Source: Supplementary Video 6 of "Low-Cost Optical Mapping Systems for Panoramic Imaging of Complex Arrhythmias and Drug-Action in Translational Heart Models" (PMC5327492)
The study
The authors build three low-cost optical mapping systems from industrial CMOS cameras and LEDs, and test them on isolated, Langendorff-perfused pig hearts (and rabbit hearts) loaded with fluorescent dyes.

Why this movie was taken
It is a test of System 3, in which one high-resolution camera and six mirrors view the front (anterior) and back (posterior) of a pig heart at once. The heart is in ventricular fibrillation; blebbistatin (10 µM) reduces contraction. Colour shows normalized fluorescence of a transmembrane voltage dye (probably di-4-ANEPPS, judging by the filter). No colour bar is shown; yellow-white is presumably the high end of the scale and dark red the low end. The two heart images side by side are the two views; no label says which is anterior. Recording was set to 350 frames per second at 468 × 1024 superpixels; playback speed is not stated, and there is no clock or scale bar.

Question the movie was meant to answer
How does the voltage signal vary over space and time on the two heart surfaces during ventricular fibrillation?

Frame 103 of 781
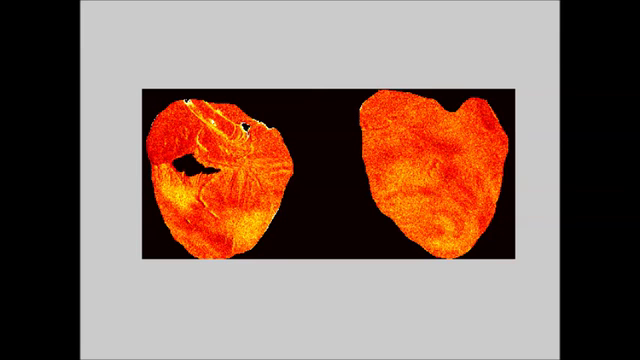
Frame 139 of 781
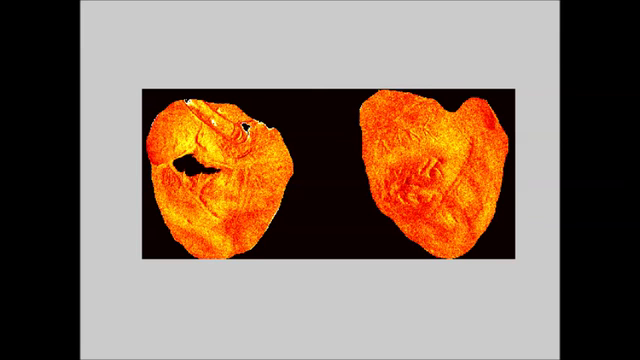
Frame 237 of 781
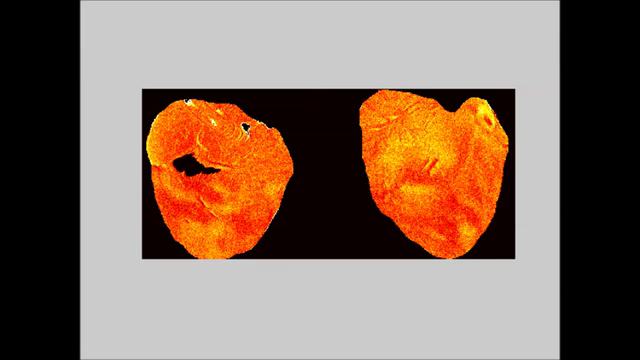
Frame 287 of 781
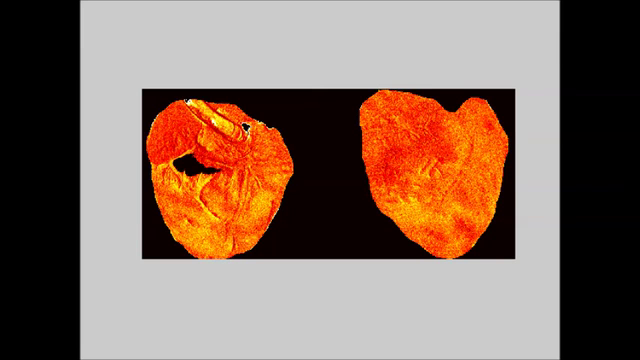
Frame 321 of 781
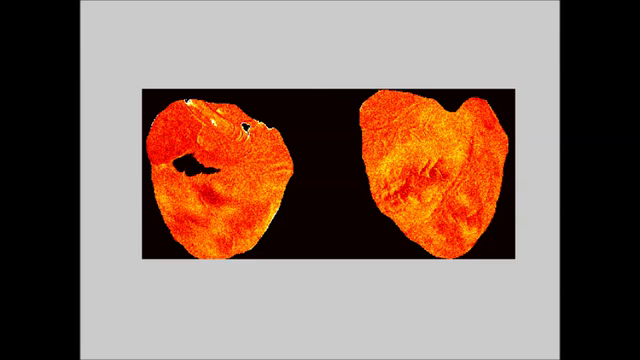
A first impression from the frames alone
The slow basal (probably atrial) beats may be triggered by selected ventricular waves rather than by an independent pacemaker. Seen: the base beside the tube rises before the lobe in all three slow cycles (112 before 134-157, 357 before 379, 758 before 781). Just before each one, much of the ventricular wall in this view is high, including the opposite flank (about 103-112, 357 and 758-761). From the notes, the lobe intervals are about 232 and 408 frames and the ventricular cycle is about 78, giving ratios near 3.0 and 5.2. Established: atria and ventricles are insulated except at the conduction axis, which can conduct backward and block many impulses. Inference: near-multiple intervals plus a similar ventricular phase fit retrograde conduction with variable block better than the notes' even choice between pacemaker and retrograde conduction. It is weak evidence: there are only three beats and two intervals, the second ratio is not exact, and other broadly high moments (201, 290, 446, 575) have no basal response.

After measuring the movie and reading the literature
Fibrillating ventricles probably drive the slow atrial beats
In two fibrillating pig hearts the upper chambers beat more slowly and in order, and the 8 of 9 beats that could be mapped followed the path taken when a paced lower-chamber beat travels backward, so some fibrillation waves are probably leaking upward, although no single wave was linked to a beat.

The tests that would settle this, a sinus-rhythm atrial map, a His recording or AV-node ablation, cannot be run on these files, and the direct test for locking to ventricular waves was not positive. What follows is strong but indirect.

The lobe and tissue around the tube are atria seen from behind (Fig. 8). While the ventricles fibrillate, they make three action-potential-shaped beats. All three start below the tube (frames 113, 343, 753), pass beside it (119, 349, 759) and reach the lobe last (141, 375, 777). That part of the observation is right.

The first reader's evidence for a ventricular trigger is not. The posterior ventricle is only middling to modestly high at the onsets; frames 357 and 759 follow the basal rise; 201, 290 and 446 are higher with no response; 575 is low. The flanks are at different phases at each onset. Median counts of 2.6 and 4.6 VF cycles are not near-multiples.

The conclusion is nevertheless probable, because of the companion movies. Video 5 shows the same heart paced from the ventricle at a stated 250 ms. Three of the first four paced beats are followed by atrial beats, after about 234 ms, 283 ms, none and 243 ms: Wenckebach-like, though from one dropped beat. In the System 1 heart, 400 ms pacing gives five of five atrial beats at a fixed delay of about 200 ms.

In VF, that second heart's atria beat at 472 ms and then 262-281 ms. Six of six VF beats reproduce the paced retrograde map (r 0.994-0.998). In Video 6 the two beats that could be mapped agree with paced beats as well as paced beats agree with each other (0.81-0.85 vs 0.81), a looser match; control windows reach at most 0.20. Intervals of 329 and 586 ms are shorter than the roughly 800 ms sinus cycle in Fig. 8, assuming both System 3 videos were exported alike. In Video 2, median VF cycles per atrial interval are 5.0, 2.9, 2.9, 3.0 and 3.1.

Seen: ordered atrial beats in VF in two hearts, with the paced retrograde sequence. Untested: that a given VF wave causes a given atrial beat, and the route. Phase-locking in Video 2 was significant only with tissue beside the atrium included; elsewhere p was 0.10-0.13. A junctional focus would give the same map.

The paper plots ventricular traces only and does not mention this in the passages read. Retrograde conduction is well known; eight searches found no mapped example in VF. I score it a new case of a known kind.

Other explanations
Junctional or low-septal automatic focus, about 12%. For: it would enter the atria at the same place and give the same map, and phase-locking was not shown. Against: uneven intervals (329/586 ms; 472 then about 270 ms), near-3:1 counts in Video 2, and demonstrated retrograde conduction. Not excluded.
Sinus pacemaker, about 7%. For: the sinus atrial sequence was never seen, so map identity with paced beats does not by itself exclude it. Against: intervals too short and uneven for the plotted sinus rhythm.
Accessory pathway instead of AV node: a route variant. Against: long, lengthening delay in Video 5, from one dropped beat.
Motion, display or scattered light, about 2%. For: edge relief around the tube. Against: action-potential-shaped beats travelling for 50-60 ms, in two systems.
Selection by a particular epicardial ventricular phase (the first reader's own evidence): not supported.

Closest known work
Nearest opened: PMC7252768 (passages read), retrograde VA conduction in 5 of 42 patients with complete AV block. Same: ventricular beats conduct backward to the atria. Differs: patients, pacing, no VF, no mapping.
PMC5327492 (source, passages read): same recordings, no atrial analysis.
Abstract only, not opened: PMC9123322 (repetitive VA synchrony from paced beats, no VF); PMC10692861 (atrial activation during ventricular pacing via AV node and accessory pathway, not VF).
Left as new: optical atrial maps during VF compared with paced retrograde maps, in two pig hearts. Eight searches found no such paper, but they cover only titles and abstracts of open papers. From memory, untested: variable retrograde conduction during VF is a textbook expectation.

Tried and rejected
Common ventricular phase at the three onsets in Video 6: none. 'Ventricle high' trigger: not specific, and frame 575 is not high at all. Phase-lock in Video 2 with all blocks: significant, but the best blocks lay beside the left atrium at near-zero lag, so contamination is likely; not significant away from it. Exact 3:2 pattern in Video 5: an earlier atrial beat was already ending at frame 1, its onset was not recorded, so the pattern cannot be checked over a second cycle. Video 3 for sinus vs retrograde order: no separable atrial signal. Video 4: viewed only, atria not usefully visible. A check failed on a script error, rerun as a check.

